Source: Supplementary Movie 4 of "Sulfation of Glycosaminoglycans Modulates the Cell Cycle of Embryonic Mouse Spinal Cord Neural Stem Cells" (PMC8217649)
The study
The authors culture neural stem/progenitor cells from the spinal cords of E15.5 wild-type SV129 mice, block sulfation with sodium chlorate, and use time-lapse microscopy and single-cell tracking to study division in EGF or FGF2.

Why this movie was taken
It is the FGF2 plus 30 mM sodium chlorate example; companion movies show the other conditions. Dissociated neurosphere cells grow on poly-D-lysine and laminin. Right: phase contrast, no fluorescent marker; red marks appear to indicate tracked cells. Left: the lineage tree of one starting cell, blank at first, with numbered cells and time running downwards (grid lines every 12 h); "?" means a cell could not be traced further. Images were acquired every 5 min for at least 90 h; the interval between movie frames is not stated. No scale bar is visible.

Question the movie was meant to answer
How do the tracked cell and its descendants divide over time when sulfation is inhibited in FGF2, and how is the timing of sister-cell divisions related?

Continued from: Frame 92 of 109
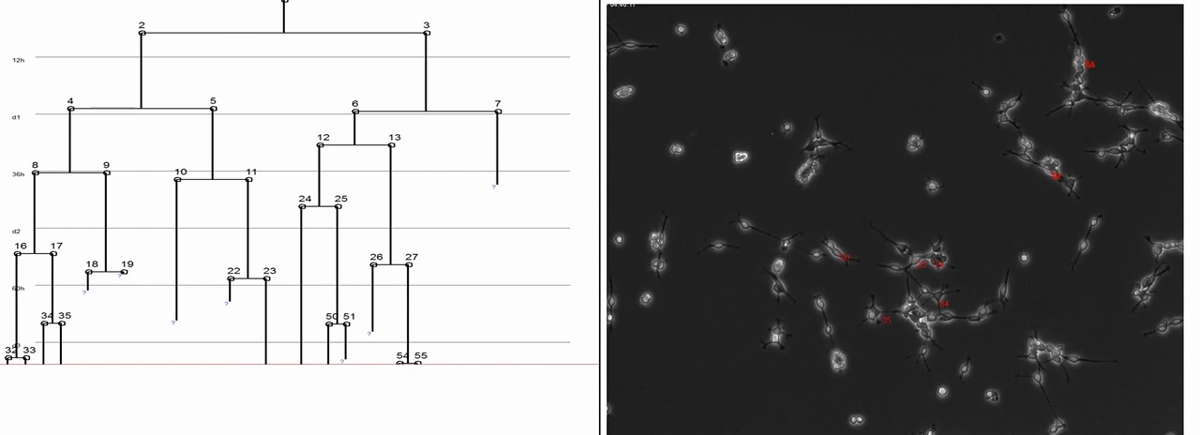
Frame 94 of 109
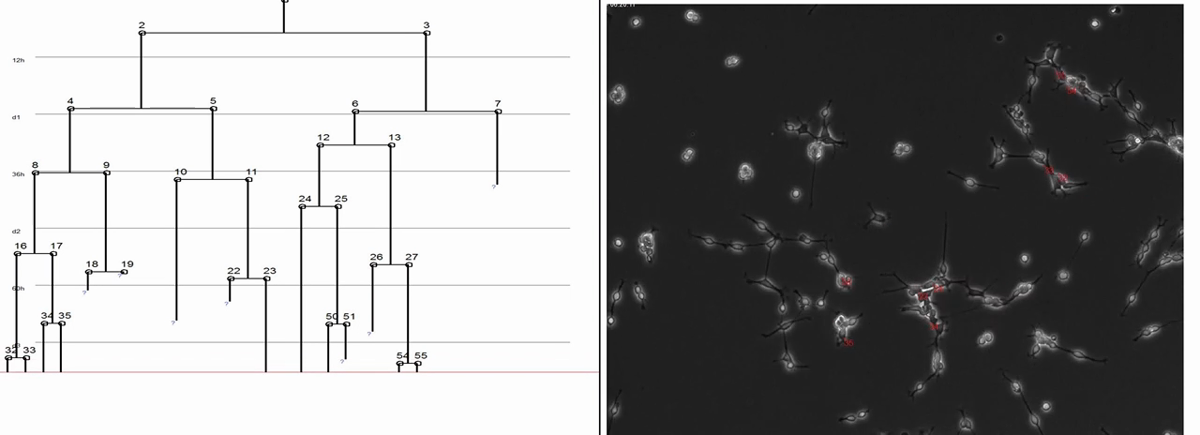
No tracked progenitor divides over these 100 minutes (clock about 76.7 to 78.3 h). The newest daughters are instead recovering from mitosis. Cells 32 and 33, about 3 h old, have elongated and slid apart along their chain, and 54 and 55, about 2 h old, overlapped until they too began to separate. Both pairs stay next to each other, so re-adhesion and spreading after division still work despite undersulfation.

The central cells regroup by migration. Cells 23 and 24 moved into the clump, while 34, which I described as leaving it, now lies along its lower arm. Cell 35 remains outside, beside a bright lobed cluster, so sisters 34 and 35 have different neighbours at the same age, about 10 h. Cell 50 spread, then rounded at a chain's end; at that age and with repeated false alarms, this is probably a brief loss of adhesion.

Cell 23, at about 20 h, is nearing its mother's 21 h cycle; 24 is undivided at about 35 h, so slowed G1 or cell-cycle exit remains likely.

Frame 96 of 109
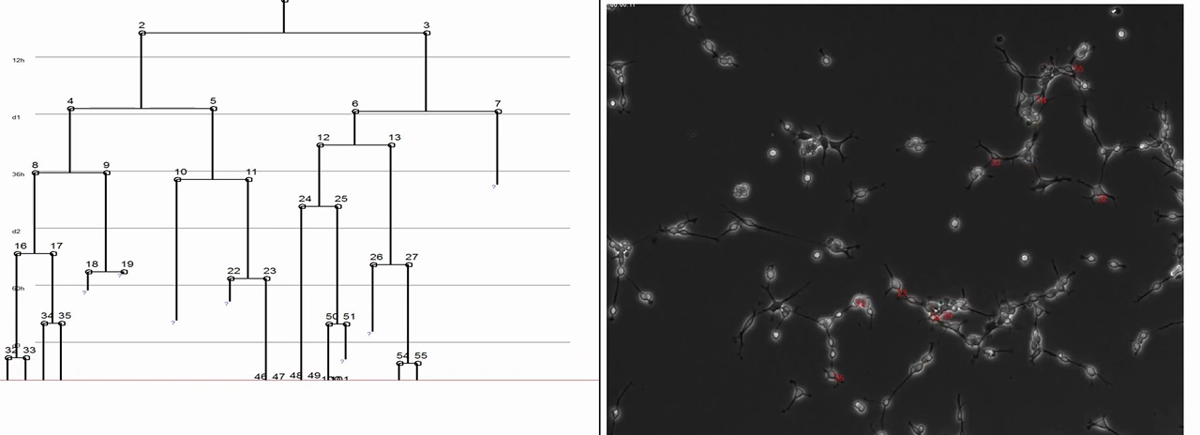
Cells 23, 24 and 50 are close to dividing, although no tracked progenitor divides by about 80 h. The tree now announces their daughters, 46/47, 48/49 and 100/101. If 24 divides, at 37 h old it will have the longest cycle here, almost three times its mother's 13 h. That would favour reversible quiescence or a long hold in G1 or G2 over the permanent cell-cycle exit I left open. Cell 23, at about 21.5 h, nearly matches its mother, whereas 50, at only 12 h, would take half its mother's 25 h. Cycle length therefore still varies widely under one chlorate dose.

Cell 50 has stayed compact and phase-bright at its chain's end, so its rounding may be premitotic rather than the brief detachment I suggested. Cell 23 still has processes and has migrated to the clump's edge, while 34 has moved in beside 24. Cell 35 now shares a chain with distant cousin 50, and sisters 32 and 33 have parted, so motility persists.

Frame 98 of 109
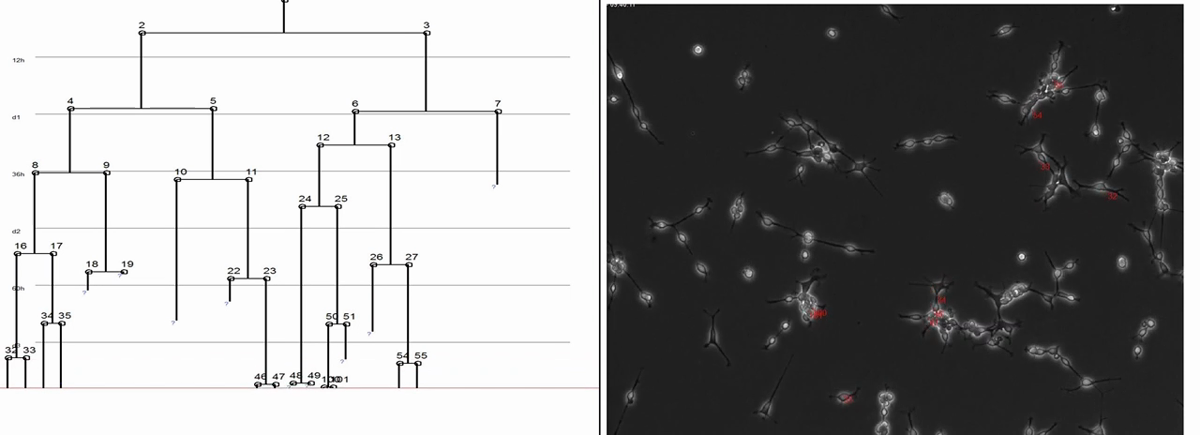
Three progenitors complete division within about an hour, so the cell cycle still runs to its end after more than 80 h in chlorate. By the tree, cell 24 divided at about 80.5 h, 23 at about 80.8 h and 50 at about 81.4 h, after cycles near 37, 22 and 13 h. Cell 50's is the sixth successive division in its line from the founder. Cell 24's division rules out the permanent exit I left open, favouring temporary quiescence or a very long G1 or G2. It trailed sister 25 by over 12 h, whereas 50 cycled in about half the time of its mother, 25, so length is neither fixed by lineage nor uniformly stretched by exposure.

Cell 50 became a bright sphere at its chain's end, then daughters 100 and 101 appeared, confirming premitotic rounding. That chain has since drawn into a compact cluster. Cells 23 and 24 shared a clump, but 50 divided elsewhere, so contact alone cannot explain the coincidence. Crowding leaves the clump's identities uncertain, and 48 and 49 could not be followed beyond birth, so cell 24's division rests on the tracking.

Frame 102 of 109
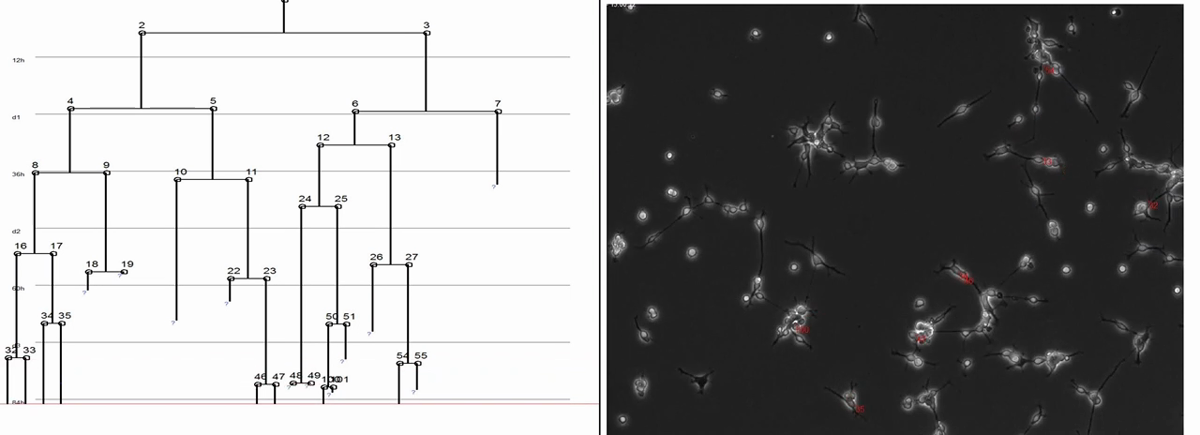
No tracked progenitor divides over this interval of about 3.3 h (to about 85 h by the tree), and the family is again between rounds of division. Cells 34 and 35 are undivided at about 17 h, already past their mother's 15 h, while 46 and 47 are only about 4 h old and probably in G1.

The cells spend the time making and breaking contacts. Cell 47 crawled out of the clump and then returned, while its sister 46 left with distant cousin 34; these two now lie together at the tip of a process joining a neighbouring network. The clump has drawn into a compact, lobed body. Cell 32 withdrew its processes, rounded, then elongated within an hour or so and joined another group, so undersulfated cells still re-adhere.

Cell 55 was lost at about 82 h, only 5.5 h old, and cell 101 at about 82.5 h, an hour after birth, both probably through crowding. Its sister 100 is still followed inside a tight cluster at about 3.5 h old. With 48 and 49 also lost, few of the newest daughters can be timed, and their survival is unknown.

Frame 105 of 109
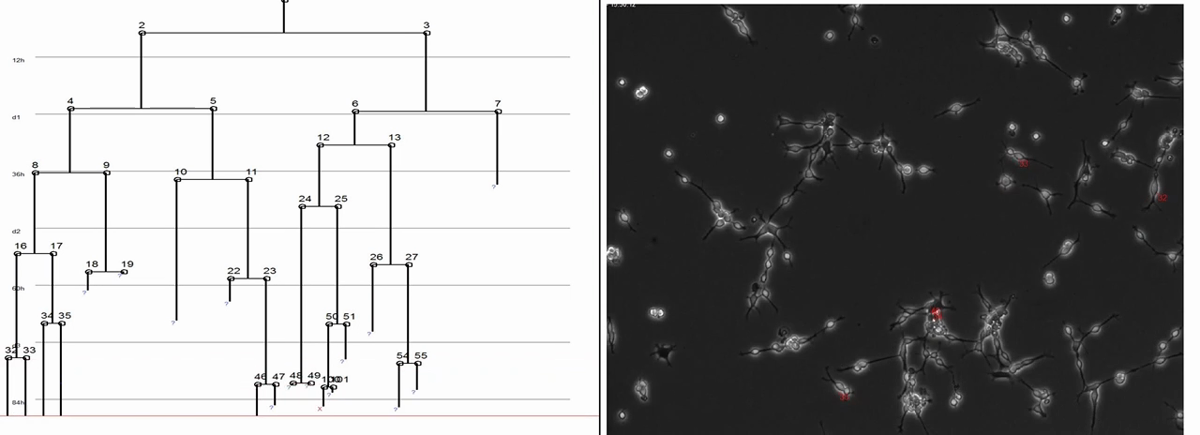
No tracked progenitor divides over these 2.5 h (to about 87.5 h by the tree). Cells 34 and 35 are undivided at about 19.5 h, already beyond their mother's 15 h, while 32 and 33 are only about 12 h old.

The cells keep regrouping: 34 and 46 let go of the neighbouring network as an elongated pair, shortened into a brighter, compact body, then joined the top of a clump. Other clumps sent out processes and linked into a wider network, so contact and traction still work despite undersulfation. Cells 32 and 33 stay spread.

Cell 100's track ends at about 85.5 h with a cross, the mark for a dying cell in an earlier study tracked with similar trees (PMC6078350), so this is the only death recorded in the family. A dark, ringed body appears beside its former cluster from about 86.7 h and may be its remains, though the link is not tracked. Cells 47 and 54 were lost at about 85 to 85.5 h, probably through crowding for 47. All five cells still followed descend from cell 2, so cell 3's branch can no longer be timed, although losing track does not show that it died out.

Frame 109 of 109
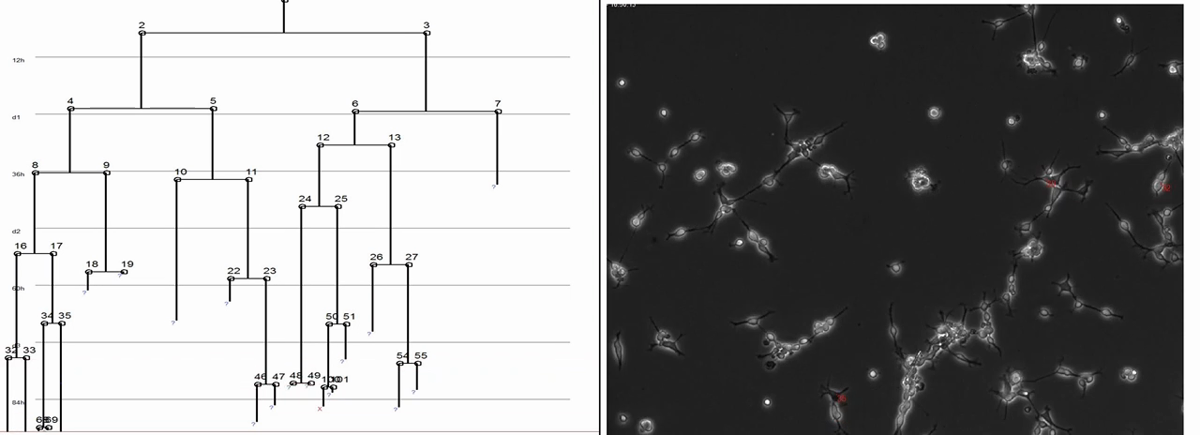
Cell 34 has divided, so a second line of descent, now in cell 2's branch, has completed six successive divisions during about 90 h in chlorate, as the line through cell 50 had done earlier. By the tree, this happened at about 90 h, after a cycle near 22 h against its mother's 15 h. Its clump hides mitosis itself, and 68 and 69 are no longer marked in this final frame, so the split rests on the tracking. Sister 35, outside the clump, is undivided at nearly 23 h, about 1 h behind; 32, which rounded for about an hour and respread, and 33 are undivided at about 15.5 h. Cell 46 was lost at about 88.5 h, probably through crowding.

The clump loosened, extended processes and joined other chains into a network reaching toward 33, so contact and migration persist. The culture is still far from confluent: the area covered by cells has risen only two- to threefold since the start, so most cells probably divided less, or survived less, than this family.

Overall, undersulfation did not stop this family cycling, but cycles ran from 7 to 37 h and sister gaps from 0.5 to over 12 h. Which phase varied was not visible, and chlorate's share needs the untreated movie.

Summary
FGF2 keeps spinal cord progenitors cycling, and heparan sulfate normally helps it bind its receptor; chlorate starves the cells of the sulfate donor for new chains. This family nevertheless kept dividing. By the tree, founder 1 divided at about 7 h and cells 2 and 3 at about 23 h. Cells 6, 4, 5 and 12 followed between 30 and 43.5 h, and 8, 13, 9 and 11 between 53 and 58.5 h. Cells 17 and 25 divided at about 68 h, 16 and 27 at about 75–76 h, 24, 23 and 50 at about 80–81.5 h, and 34 at about 90 h. One death is marked, cell 100 at about 85.5 h. Completed cycles ran from 7 to 37 h and mostly lengthened: about 16 h for cells 2 and 3, 7–15 h for their daughters, 13–25 h in the next generation and 15–37 h after that. The progenitors began sparse and often rounded, then became bipolar or branched, migrated, and joined chains and networks irrespective of kinship; untreated cells in FGF2 have similar shapes (PMC6078350). Residual sulfation, heparin if present in the medium, or heparan-independent signalling may have sustained them, but neither sulfation nor signalling was measured.

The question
This movie answers the question partly. With sulfation inhibited, the family still divided repeatedly, two lines six times (through 50 and 34). Sister timing was close in pairs 2/3 and 4/5 and mostly loose afterwards. The six pairs in which both sisters divided differed by about 0.5 h (2/3), 1.5 h (4/5), 4 h (8/9), 7 h (16/17) and 12 h (12/13 and 24/25). In two more pairs, the undivided sister was followed at least 8 h (6/7) and 8.5 h (10/11) before being lost. Frame 67 shows the early pairs, and frames 85, 96 and 109 the later ones. For comparison, untreated progenitors in FGF2 averaged about 23 h in the second generation and 15 h in the third, shortened with further generations, and most sisters divided within a few hours of each other (PMC6078350). The early cycles here are therefore not slow, while the later lengthening and loose sisters differ from that pattern. One family, many lost cells and no untreated family filmed alongside mean chlorate cannot be named as the cause.

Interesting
Later cycles lengthened where untreated ones shorten. Earlier work found chlorate raising ERK phosphorylation and holding precursors in G2, with S-phase entry unchanged (PMC3423038), so a G2 delay is at least as plausible as a weak FGF2 signal in G1. Confidence is moderate for the lengthening and low for its cause; a FUCCI reporter with and without chlorate and heparin would test it.

Sister gaps seemed to widen over generations, and cell 3's branch was looser than cell 2's. Inherited regulators may dilute, or the branches may differ in state. Confidence is low; many families are needed.

Cell 24 divided after about 37 h, so a long delay was not permanent exit. Confidence is moderate, because its clump could hide identity swaps and both daughters were lost at birth; a CDK2-activity reporter with nuclear labels would help.

The area covered by cells rose only two- to threefold in 90 h, while this founder's lines passed through five or six divisions. The tracked family is probably among the most active; counting all cells would test this, since clumping also hides area.

Cells 10, 16 and 32 rounded and respread without dividing, and 16's label once jumped about ten cell diameters, possibly a tracking swap. Undersulfated proteoglycans may weaken adhesion. I am fairly confident of the rounding, less of the jump, and unsure of the cause. Untreated cells, sulfate rescue, and adhesion assays would test it.

